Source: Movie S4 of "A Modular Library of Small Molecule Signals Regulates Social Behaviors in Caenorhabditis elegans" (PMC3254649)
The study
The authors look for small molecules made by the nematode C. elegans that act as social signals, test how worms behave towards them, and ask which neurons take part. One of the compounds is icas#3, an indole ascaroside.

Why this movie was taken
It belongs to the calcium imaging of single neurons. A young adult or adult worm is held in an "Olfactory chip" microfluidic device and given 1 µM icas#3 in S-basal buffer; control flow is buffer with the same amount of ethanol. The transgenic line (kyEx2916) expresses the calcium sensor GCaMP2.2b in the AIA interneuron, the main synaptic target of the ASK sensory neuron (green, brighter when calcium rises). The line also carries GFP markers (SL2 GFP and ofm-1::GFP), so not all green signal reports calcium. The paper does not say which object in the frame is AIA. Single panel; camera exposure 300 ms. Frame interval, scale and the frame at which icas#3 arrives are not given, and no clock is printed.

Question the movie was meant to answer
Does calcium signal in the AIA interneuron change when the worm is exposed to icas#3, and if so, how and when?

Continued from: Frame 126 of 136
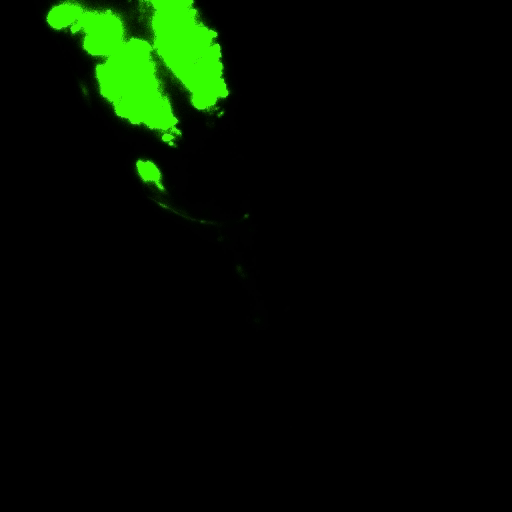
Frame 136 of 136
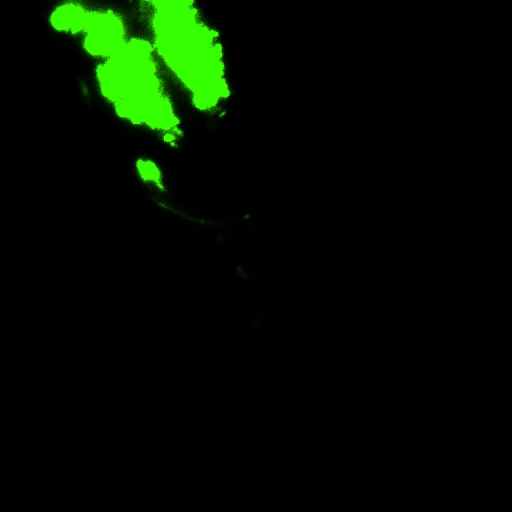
AIA ends the movie with its neurite dim and slowly getting dimmer, without another transient. The probable neurite loses brightness gradually from frame 126 to about 131, flickers slightly, then fades again near the soma and at the more distant bead; at frame 136 it is at its dimmest, about 40% below its level in the quiet early frames. Pumps and exchangers may be holding calcium low, and the sharpening at frame 126 did not grow into renewed activity. An end level below the starting one also suggests bleaching or a lasting change in depth, since the small bright spots beside the large tissue and the faint spots ahead stay roughly steady. Reduced AIA calcium relative to the start is possible too.

The soma hardly moves overall, but the large tissue edges toward it and its far lobe swings inward, so the restrained worm is still deforming.

Across the movie, the neurite gives the best evidence for AIA activity: brief rises near frames 39 and 60, then a prolonged raised period from about 67 to 100 with peaks at 68, 74 and 87, returning to rest soon after. The small bump at 115 is weak evidence because focus changed with it. The raised period could be an icas#3 response or spontaneous activity; without stimulus timing or a buffer-only comparison, this recording cannot decide. The saturated soma adds no evidence.

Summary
ASK, a sensory neuron with its ending at the nose, synapses onto AIA, an interneuron that helps balance forward movement against turning. GCaMP in AIA should brighten as calcium enters and dim as pumps and exchangers remove it and the sensor unbinds. The probable soma is saturated throughout, so the thin probable neurite carries the evidence. It stays within about 15% of rest until frame 37, then rises briefly at 38–39 (about 1.8-fold) and at 60–61 (about 1.5-fold), each time returning near rest. From frame 67 to about 100 it stays raised continuously: it peaks at 68 (2-fold), 74 (2.7-fold) and 87–88 (3.6-fold), from successively higher troughs, then decays to rest by about 102. A small bump at 115 (1.3-fold) follows, and the neurite ends about 40% below its early level. These ratios are of displayed brightness and are not calibrated calcium. The head repeatedly retracts and extends slightly, but it is still at the 60 and 87 rises and nearly so at 74. The large, lobed bodies are probably coelomocytes, which ofm-1::GFP is known to mark, and do not report calcium.

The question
Partly. The movie supports a clear change of calcium in AIA but cannot link it to icas#3. The probable neurite shows a raised period of about 34 frames, 67–100, built of stepwise rises and ending in a slow decay, while spots outside AIA do not follow it. At 300 ms exposure per frame that is at least 10 s if every recorded frame is shown. It could mark the stimulus, but nothing in the frames shows when icas#3 arrived or left, and the rises at 39 and 60 come before it. The 115 bump is weak, because a structure outside the neurite brightened nearly twofold with it. The low ending could reflect lower calcium, bleaching or defocus. The saturated soma could hide a response. In other work ASK is active at rest and inhibited by pheromones, and glutamatergic sensory neurons hold AIA inhibited (PMC6894930), so a rise in AIA through disinhibition is plausible. Deciding needs the stimulus times, an unsaturated intensity trace and a buffer-only recording.

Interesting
1. The neurite climbs in steps, with rises at 67–68, 73–74 and 86–87 each starting before the last has cleared. Repeated inputs may be summing, or a maintained drive may fluctuate. In another setting AIA had a stable baseline with little spontaneous activity and all-or-none depolarization (PMC6894930), which makes the graded steps notable. Confidence is fairly high for the raised period, low for the cause. Repeat with timed icas#3 and buffer pulses, with and without ASK, and in synaptic-release mutants.

2. The stretch near the soma, the distant bead and the isolated spot rise together at 74 and 87 by similar factors, so the spot may belong to the same neurite, with depolarization spreading along it. At frame 34, however, the spot brightened with a structure far from it while the neurite did not, so focus also affects it. Confidence is moderate to low. Fast volumetric imaging with a calcium-independent red marker would test continuity and timing.

3. Some rises accompany retraction (38–39, 67–68), whereas those at 60 and 87 come with the head still and the retraction at 125–126 brings none. The neurite is also bright and later dim while the head is similarly retracted (74 and 105), so position alone does not set its brightness. AIA activity might still be loosely coupled to motor state. Confidence is low. Ratiometric imaging with position tracking, with and without a paralytic, would separate these.

